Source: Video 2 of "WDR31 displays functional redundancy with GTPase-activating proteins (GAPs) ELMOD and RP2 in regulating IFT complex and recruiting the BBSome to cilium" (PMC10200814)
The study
The authors use C. elegans mutants, with zebrafish and human cells, to ask what the WD-repeat protein WDR-31 and two GTPase-activating proteins, ELMD-1 (ELMOD orthologue) and RPI-2 (RP2 orthologue), do in cilia and in intraflagellar transport (IFT), the two-way movement of protein complexes along cilia.

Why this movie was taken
To follow one IFT-B component, OSM-6 (human IFT52), tagged with GFP (shown in white), in cilia of living worms immobilised with levamisole. Three panels, left to right: wild type, wdr-31;elmd-1 double mutant, wdr-31(tm10423);rpi-2;elmd-1 triple mutant. These are probably tail phasmid (PHA/PHB) cilia, but the movie does not say. Brackets mark the cilia base, at the top; arrowheads at the far end probably mark the ciliary tip; asterisks are not explained. Epifluorescence time-lapse, acquired at 3 frames per second for up to 120 frames; no clock is printed and playback speed is not stated. Scale bar 3 µm.

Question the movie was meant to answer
How is OSM-6::GFP distributed along the cilium, and how does it move, in each genotype?

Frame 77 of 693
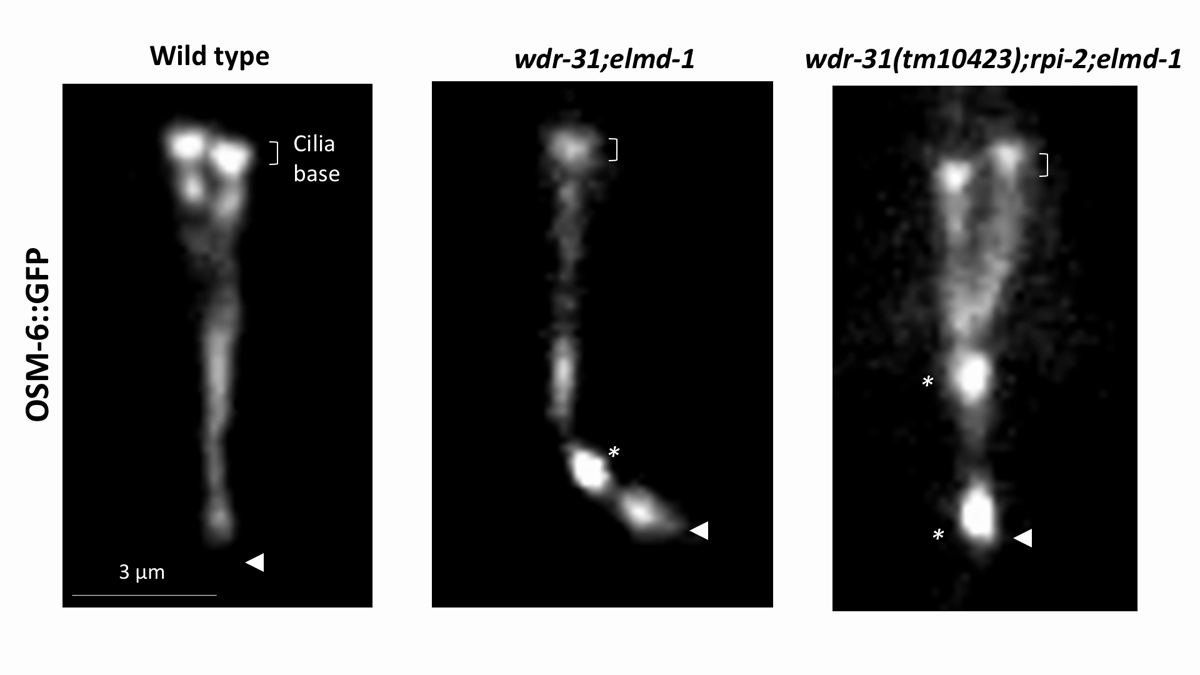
Each sensory neuron here ends in a cilium that it builds and maintains by IFT. IFT-B and IFT-A complexes assemble into trains at the base; in worm cilia generally, kinesin-II and OSM-3 carry them outward, OSM-3 alone serves the distal segment, and dynein-2 brings them back. OSM-6::GFP reports where IFT-B is, and the movie asks whether losing WDR-31 with the GAPs ELMD-1 and RPI-2 disturbs that circuit.

In wild type, two neighbouring cilia, probably PHA and PHB, each about 8 µm from base to tip, converge into a shared bundle. OSM-6 is concentrated at their bases, where trains would be loaded, and continues along the bundle to its end without a large distal deposit. In wdr-31;elmd-1, the base is weak relative to the distal cilium, the shaft is patchy, and OSM-6 forms a bright clump at the asterisk and another near the tip, beyond a bend. In the triple mutant, two bases remain visible, but the brightest pools lie near where the cilia converge and at the distal end.

IFT-B therefore enters both mutant cilia but collects within them. Inefficient turnaround or return is a plausible cause, as is altered ciliary structure; one frame cannot show direction or whether the clumps are stationary. Display scaling may differ, so base-to-tip distribution within each panel is the safer comparison.

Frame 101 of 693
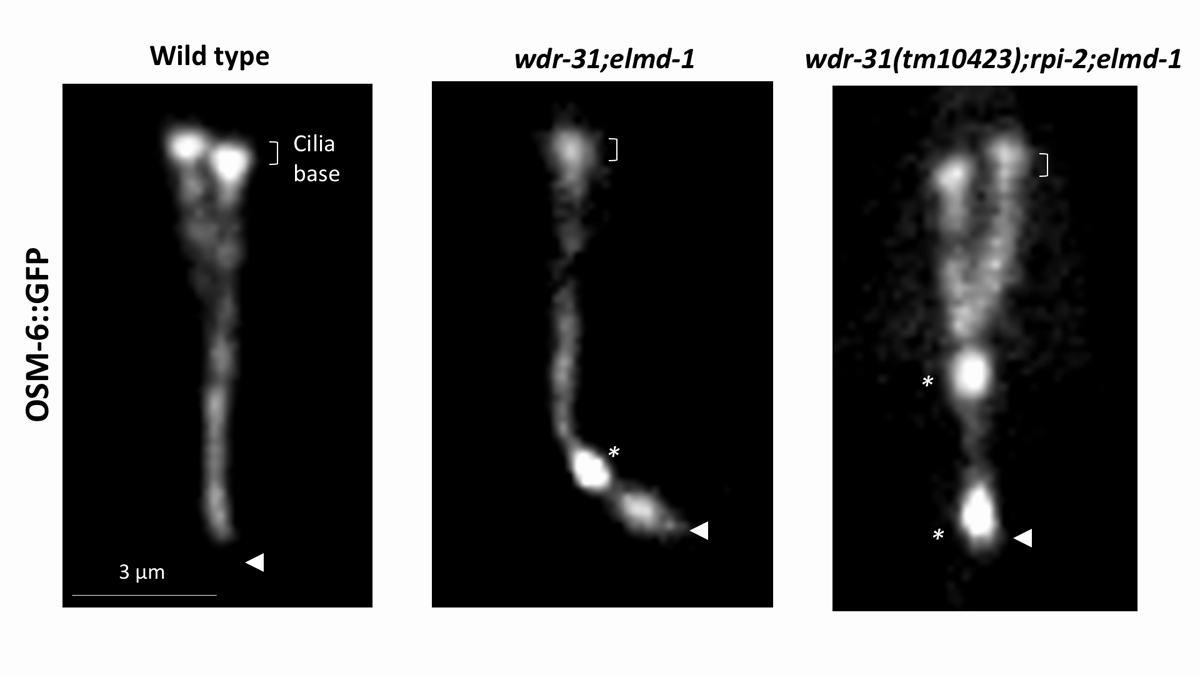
Wild-type cilia are moving IFT-B outward while keeping a large pool at their bases. The OSM-6 focus just beyond each base separates from it and advances tipward by roughly 1 µm into the convergence. Ahead of them, a mid-shaft concentration sharpens and then stretches into the distal shaft, still without a lasting distal deposit. This is the behaviour of trains leaving the base; in two bundled cilia any fainter returning trains would be hidden.

The mutants also move some IFT-B. In wdr-31;elmd-1, the front of the mid-shaft patch advances by about half a micrometre and fills the dim gap before the asterisked clump, so the patchiness was at least partly trains in transit rather than a fixed break in the cilium. In the triple mutant, a small OSM-6 packet appears beyond the proximal pool and bridges the space to the distal pool, while OSM-6 in the arms fluctuates modestly.

The clump and tip pool of wdr-31;elmd-1 and both triple-mutant pools stay in place, so much IFT-B is retained even though some still travels. The pools could exchange OSM-6 with passing trains, which bulk fluorescence cannot exclude.

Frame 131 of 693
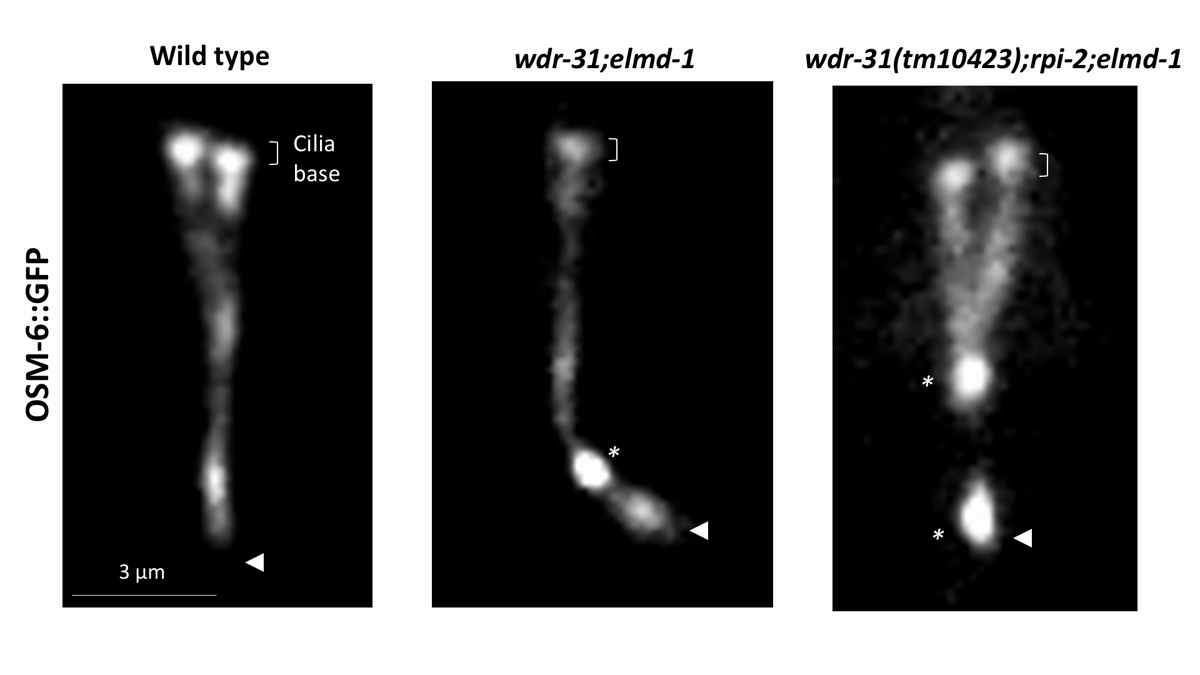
In wild type, IFT-B keeps travelling outward. OSM-6 gathers into a mid-shaft patch and a distal patch with a dimmer stretch between them, and both patches advance tipward over successive frames, the mid-shaft one by roughly 0.4 µm. Trains joining the mid-shaft patch from behind probably make it seem slower than the trains themselves. Meanwhile one base extends OSM-6 into the proximal shaft, probably another train or cluster departing. Net tipward movement fits kinesin-driven trains; any fainter returning trains would be hidden.

The mutant pools do not share this movement. In wdr-31;elmd-1, the clump and distal pool stay put while the shaft flickers and a small bead buds from the base, with no advancing front that is clear by eye. In the triple mutant, the packet between the two pools fades early and the gap then stays nearly dark, yet both pools persist. Traffic across the gap is probably intermittent, although weaker trains could fall below the display threshold, so the dark stretch need not mean a broken axoneme.

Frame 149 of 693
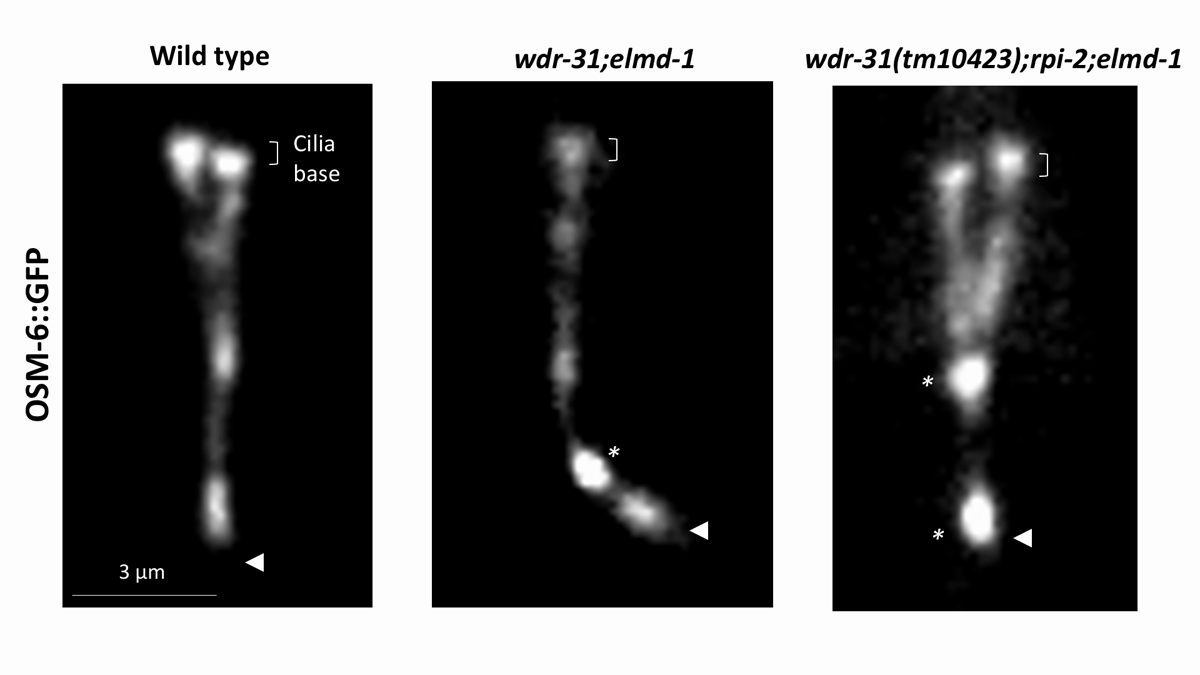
Wild-type cilia continue net outward IFT, and one cluster is now arriving at the distal end. The mid-shaft OSM-6 patch moves steadily tipward by about 0.7 µm, while the distal patch moves a little less and settles against the end of the bundle, where trains would be remodelled for return. The picture changes only once every six movie frames; if each new picture is one exposure at the stated 3 per second and exposures are evenly spaced, this interval lasts 1 s. The mid-shaft speed is then near the 0.7–0.8 µm/s known for kinesin-II and OSM-3 together in amphid middle segments (PMC3112216). OSM-6 leaving one base thins out toward the convergence, so another outbound cluster is possible but less distinct.

In wdr-31;elmd-1, OSM-6 breaks up into faint beads. A proximal bead emerges, but the mid-shaft one hardly moves; it could be slow, stalled, or several overlapping trains replacing one another. The mutant pools remain fixed, and the triple mutant's gap stays nearly empty, so their contents are still retained or replaced in balance.

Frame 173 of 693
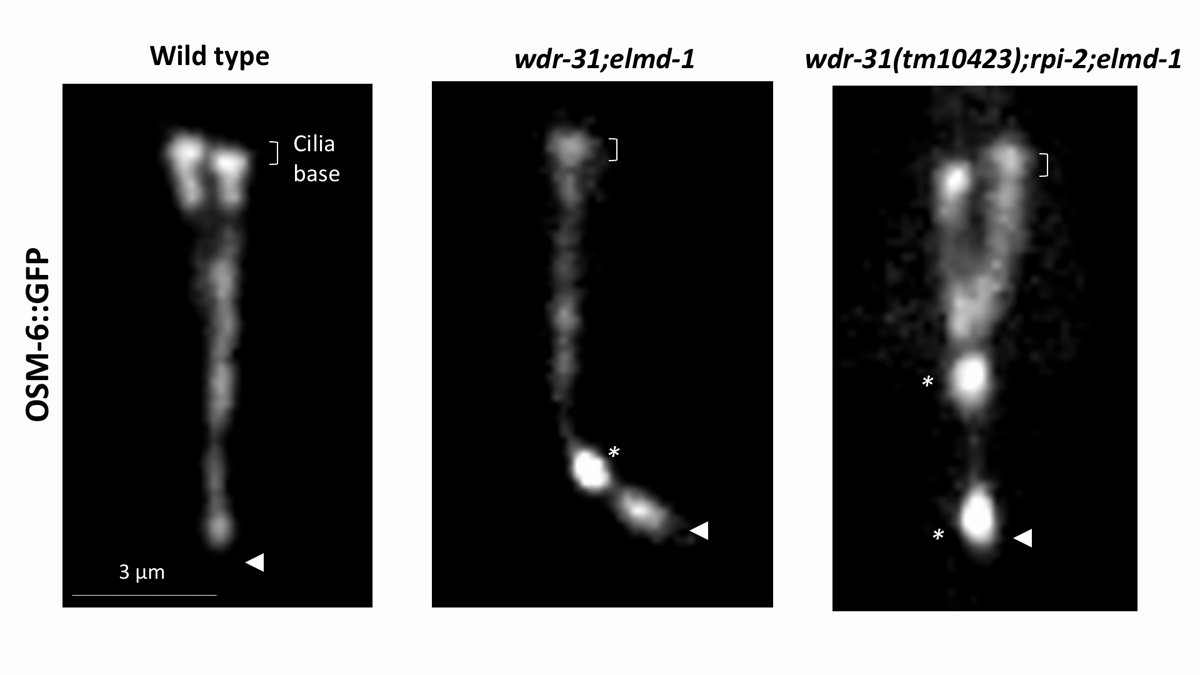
Wild-type cilia now clear IFT-B from the tip instead of storing it. The OSM-6 cluster that reached the distal end fades to a small tip spot, falling to about half its intensity, as expected if trains come apart and their subunits disperse or return with dynein-2, although no returning cluster can be followed. The mid-shaft cluster moves only about 0.5 µm tipward while dimming and stretching, roughly 0.4 µm/s, slower than before; this patch is probably several overlapping trains. OSM-6 gathers behind it, and late in the interval both proximal segments brighten, perhaps with newly loaded or returning trains.

In wdr-31;elmd-1, the shaft beads dissolve and a faint one re-forms without a traceable path. Both mutants keep their distal pools, unlike wild type, pointing to poor clearance. A faint OSM-6 thread again bridges the triple mutant's gap, favouring continuity and occasional passage between its pools.

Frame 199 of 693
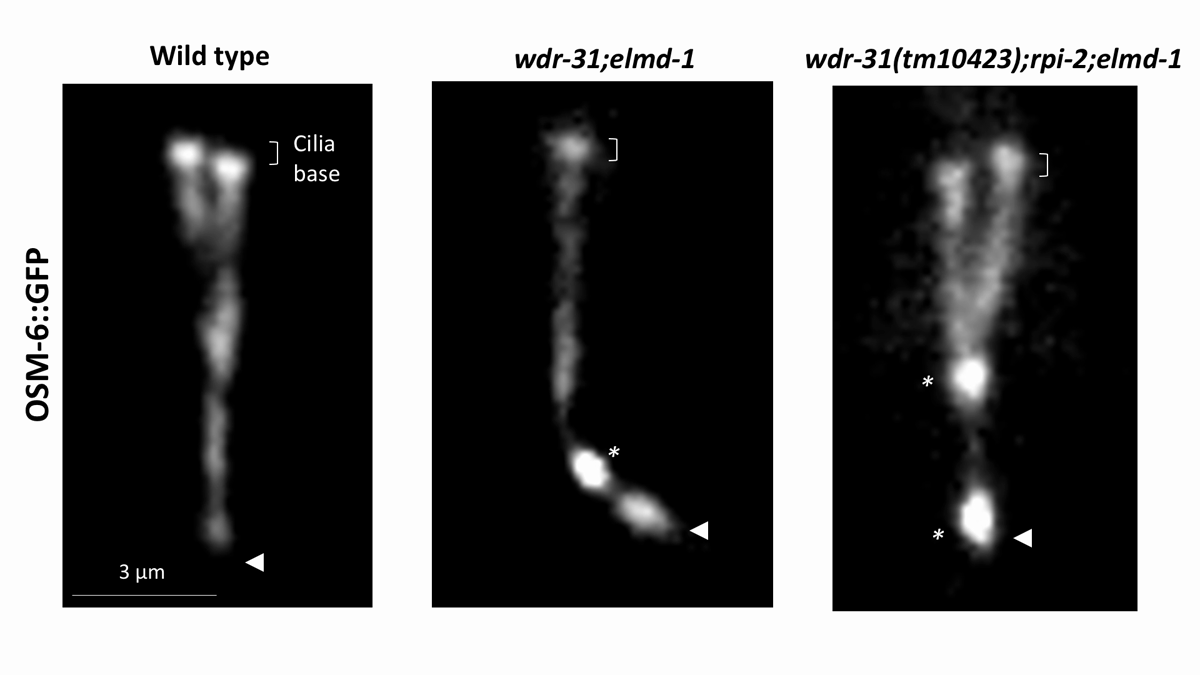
Wild-type cilia send another wave of IFT-B outward. The OSM-6 foci just beyond the bases, which I had left as either newly loaded or returning, now stretch tipward into the convergence, favouring outbound trains. Ahead of them, a diffuse mid-shaft cluster tightens into a broad patch, and both it and the cluster ahead shift tipward by about 1 µm. By the even-spacing assumption that takes about 1.5 s, again near 0.7 µm/s, though trains merging in the bundle could shift these peaks too. The tip spot dims further, so clearance continues.

In wdr-31;elmd-1, IFT-B gathers in the shaft just before the clump, with a slight tipward drift. Trains probably still approach the clump, but slow or queue there; its brightness does not visibly change.

In the triple mutant, one base focus dims and spreads into its arm, suggesting that IFT-B still enters. The thread between the pools stays faint and neither pool empties, so retention beyond the convergence persists.

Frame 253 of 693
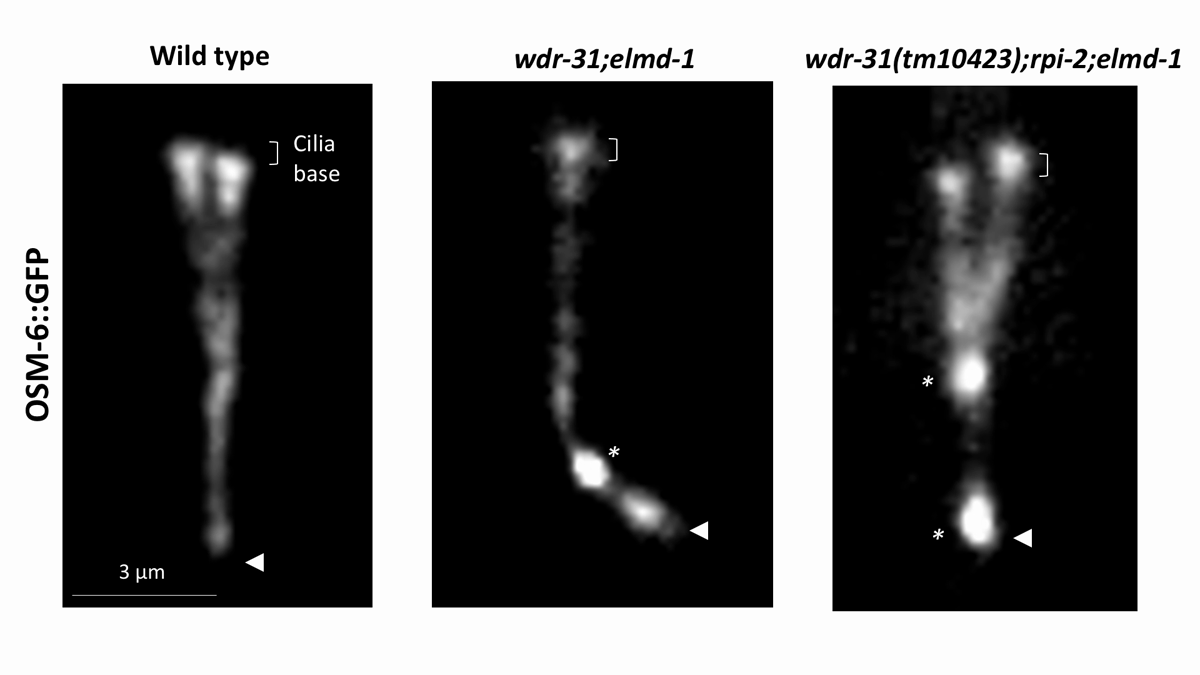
Wild-type cilia complete another delivery of IFT-B to the tip while reloading their proximal segments. The distal OSM-6 cluster runs into the end of the bundle, then leaves only a small tip spot, again without a lasting deposit. The mid-shaft cluster behind it stretches: its front edges tipward while its peak lingers, then dims. Net peak movement is about 1 µm in roughly 3 s by the even-spacing assumption, too slow for one freely running train. Trains may be spreading out as kinesin-II hands over to OSM-3, or several may overlap. New foci form just beyond both bases, probably the next departures.

In wdr-31;elmd-1, IFT-B does run outward: the front of the bright distal-shaft patch advances by almost 1 µm in about 1 s until it nearly meets the clump, which does not change. Behind it, OSM-6 spreads from the base and beads re-form in the shaft. In the triple mutant, OSM-6 thins in one arm and gathers before the proximal pool, suggesting continued supply. Both pools persist across a nearly empty gap, so even with IFT-B still entering, neither mutant shows the tip clearance seen in wild type.

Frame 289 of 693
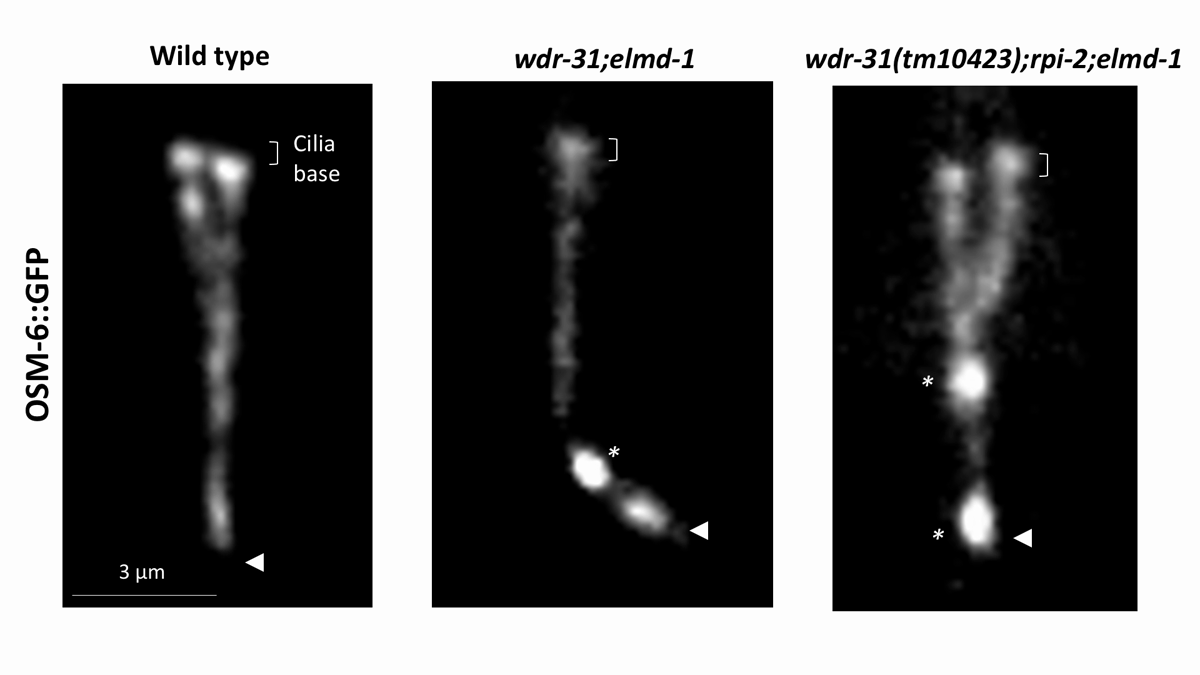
Wild-type cilia send out another batch of IFT-B, but departures from the two bases are unequal. A dim gap opens behind the mid-shaft OSM-6 cluster, and its rear edge moves tipward by about 0.5 µm before OSM-6 following from the convergence fills the gap. The cluster's peak then nearly stalls while a separate distal patch brightens near the tip, probably because leading trains run ahead of slower ones. Of the two foci I called the next departures, one disperses into its shaft, but the other separates from its base and then lingers about 1 µm beyond it. It may be slowed crossing the transition zone, where kinesin-II moves at only 0.1–0.35 µm/s in phasmid cilia (PMC11043347).

In wdr-31;elmd-1, OSM-6 thins in the distal shaft, leaving a gap before the clump, which neither visibly grows nor empties. In the triple mutant, OSM-6 spreads from the bases into the arms, and late in the interval a faint packet extends from the proximal pool toward the distal one, beginning to bridge the gap. Its movement is tipward, so IFT-B passes this pool instead of stopping there, although the pool does not empty.

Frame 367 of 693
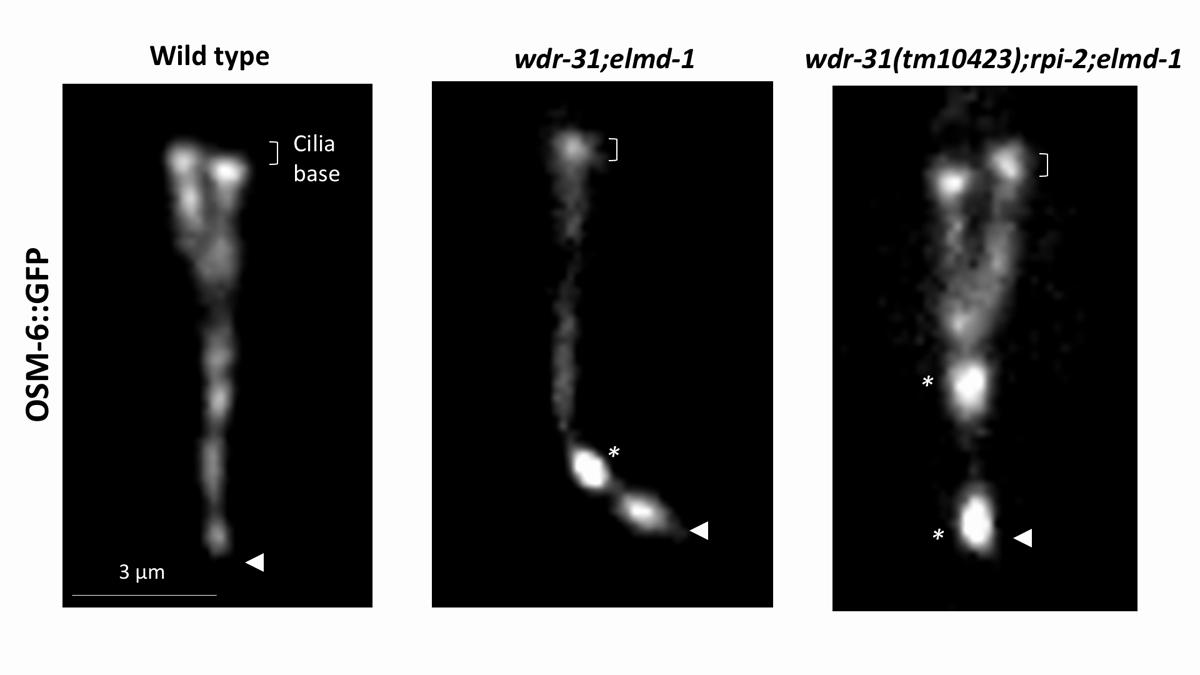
Wild-type cilia release the IFT-B cluster that had lingered beyond one base. Its OSM-6 focus stretches, detaches and reaches the convergence, so it was delayed rather than stuck. Ahead of it, a compact OSM-6 spot runs about 2 µm tipward in roughly 3 s by even spacing, again near 0.7 µm/s and the clearest single track so far. New foci then build at about the same distance from both bases and spread into the shafts, supporting a recurrent slow step there, probably at the transition zone. The distal patch empties to a small tip spot, so delivery and clearance stay balanced.

In wdr-31;elmd-1, OSM-6 repeatedly fills and vacates the gap before the clump, which remains unchanged. In the triple mutant, a bead leaves one base and creeps along its arm at only about 0.3–0.4 µm/s before dispersing, so a slow proximal step is present there too. OSM-6 also crosses the gap tipward again, first finishing the crossing seen before and later as a fainter packet, and some gathers before the proximal pool. IFT-B entry and onward passage thus continue, but neither mutant's pools clear.

